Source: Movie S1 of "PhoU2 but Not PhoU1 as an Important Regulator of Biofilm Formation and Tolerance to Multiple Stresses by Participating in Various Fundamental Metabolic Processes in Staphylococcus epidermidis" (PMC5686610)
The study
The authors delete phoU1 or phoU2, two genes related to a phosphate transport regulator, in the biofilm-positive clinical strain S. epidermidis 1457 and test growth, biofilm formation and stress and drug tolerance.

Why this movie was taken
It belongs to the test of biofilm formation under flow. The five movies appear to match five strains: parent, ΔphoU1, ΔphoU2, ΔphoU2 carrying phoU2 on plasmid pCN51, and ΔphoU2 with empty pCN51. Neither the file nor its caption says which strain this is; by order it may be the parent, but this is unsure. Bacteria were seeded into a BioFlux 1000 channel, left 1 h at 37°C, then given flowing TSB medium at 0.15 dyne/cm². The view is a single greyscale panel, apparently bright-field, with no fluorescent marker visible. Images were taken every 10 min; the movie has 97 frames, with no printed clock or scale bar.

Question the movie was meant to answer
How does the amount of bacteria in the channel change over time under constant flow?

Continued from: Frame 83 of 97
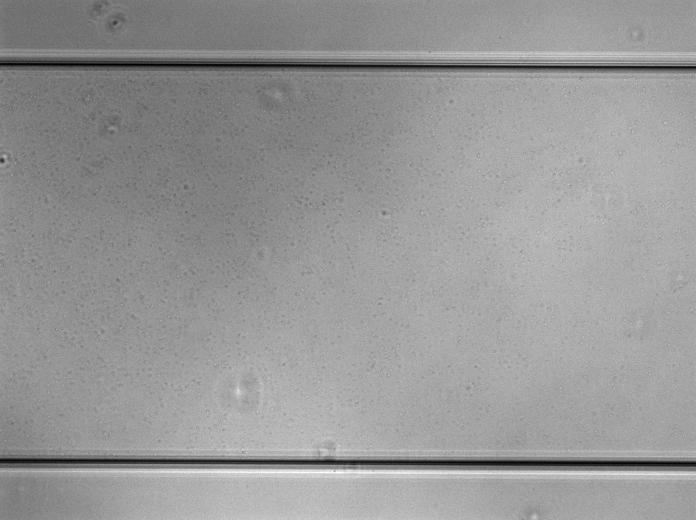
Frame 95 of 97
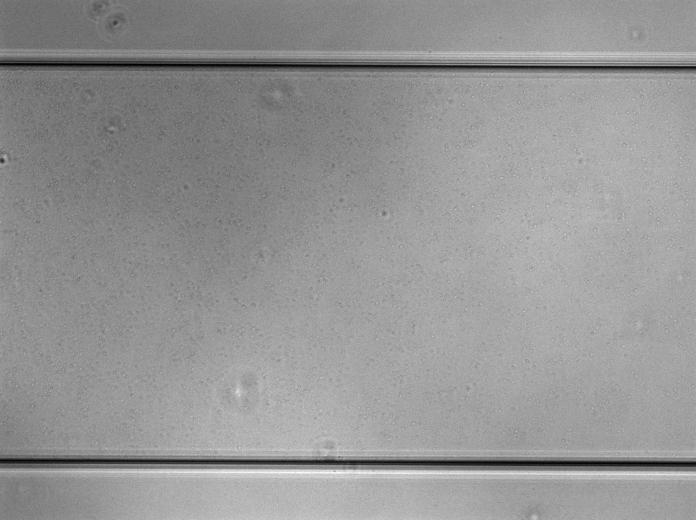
Recolonization still does not begin over another two hours. The channel holds only scattered specks, with no lasting clusters, so local biomass stays near its post-sloughing low. The few dots that keep their places throughout look like fixed marks, whereas most cell-sized specks cannot be matched even over ten minutes. Small loose groupings upstream appear at one time and are gone by the next. That favours passing or briefly held cells over a settled population dividing in place.

The specks look fainter by the end, and fewer keep a place for half an hour than two hours before. A small focus change could explain the fainter look and make weak specks harder to follow, so I would not call it a firm loss of cells. Uneven focus may also exaggerate the upstream-to-downstream gradient.

More than six hours without microcolonies since the plug left, against two to found them initially, points to poor attachment and retention. Reduced adhesiveness of shed cells, a surface altered by the plug, depleted medium or changed local flow could each contribute; none is measured.

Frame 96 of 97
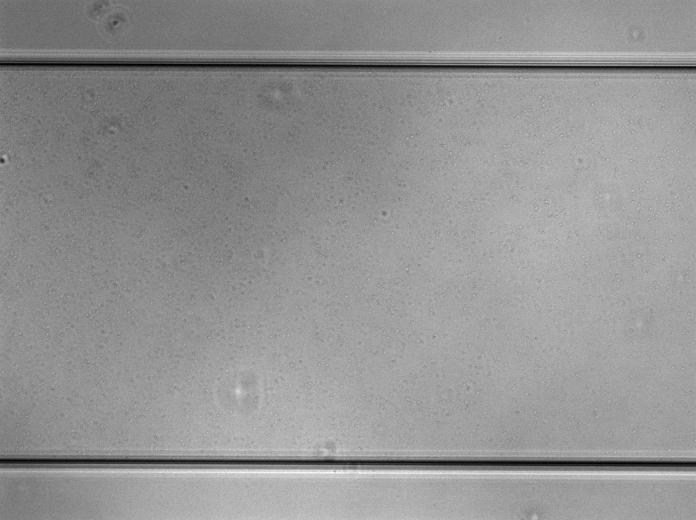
The *S. epidermidis* population shows no visible net change over these ten minutes: a sparse scatter of cell-sized specks remains, with no microcolony or returning biofilm. A few distinct dots keep their places, but most specks, clear as well as faint, cannot be matched from one time to the next. This again fits cells that pass through or hold only briefly, so daughters have no lasting founders from which to build a group.

The faintest specks are close to image noise, so their number is uncertain. The firmer evidence for poor retention is that even the clearer specks do not stay, together with the continued absence of clusters. Local biomass stays near its post-sloughing low, though this view cannot show whether biofilm persists elsewhere in the channel.

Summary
*S. epidermidis* biofilm here grows by division and by capturing clumps, and shrinks when shear overcomes its grip on the channel. Seeded cocci and pairs (0 h) founded microcolonies by 2 h and began stacking by 4 h. From about 3 h some clumps slid downstream, and by 4 h 40 min many crept, collided and fused, so growth was no longer only in place. At 5 h 30 min most of the upper half was stripped and a thick ridge stood in mid-channel, while the lower half thickened. By 7 h a cohesive mass had entered from upstream, and it jammed into a nearly channel-wide plug. The plug nearly stopped, slipped slightly, then yielded between 8 h 30 min and 8 h 40 min; it had left by 9 h 50 min. Cell-sized specks became more numerous by about 11 h, but few stayed in place and no microcolonies formed through 15 h 50 min. Cells apparently stuck to each other better than to the surface. PIA could provide that cohesion; in other work strain 1457 needs the *ica* genes to form biofilm under high shear (PMC5064449), but no molecule is labelled here.

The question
The amount of bacteria did not rise steadily to a plateau. It grew from sparse cells (frame 1) to piled microcolonies (frames 25–33). At frame 34 cover fell by about a fifth, yet the biofilm blocked more light, so material was mostly restacked or replaced. It jumped to near-complete coverage mainly by import (frame 43), then collapsed through export (frames 53–60). After that almost nothing stayed attached: the later gain in specks (frames 60–67) was mostly cells passing or touching briefly.

The movie answers clearly for covered area in this view, but only partly for bacterial amount: opaque biofilm hides thickness, clumps cross the field, and faint late specks are hard to count. One field of uncertain strain says nothing by itself about PhoU1 or PhoU2. A second channel of the set, its strain also unnamed, likewise filled by about 9 h, emptied by about 11 h 30 min and stayed nearly bare, so this course is not unique to one channel.

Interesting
1. Microcolonies creep and merge at different speeds (frames 25–33). Biofilm may thicken by collecting neighbours as well as by division. I am fairly sure of the merging, less of its share. Rolling clumps have also been described for *S. aureus* under flow (PMC6637047). Mixing two fluorescently tagged, otherwise identical strains and imaging every few seconds in 3D would separate clonal growth from gathering; *ica* or matrix-enzyme tests would probe cohesion.

2. The plug slows, holds, then slips out unevenly with little left behind (frames 43–60). This suggests a yield-like failure at the surface, with cohesion exceeding adhesion. I am moderately sure; a bubble or pressure fluctuation could have triggered it. Channel-blocking and downstream loss of microcolonies are also known in *S. aureus* (PMC6637047). Recording pressure, imaging the whole channel and stepping the shear across replicates would test this.

3. The cleared floor gains no microcolonies for about six hours (frames 59–96), against two at the start. Fewer than one speck in five is still in place after ten minutes, against nine in ten of the seeded cocci. Poor attachment, a surface altered by the plug, depleted medium or changed flow could explain it. The absence is clear, the cause uncertain. Viability staining, fresh inoculation of the cleared channel, faster imaging, tracer beads and effluent assays would discriminate.

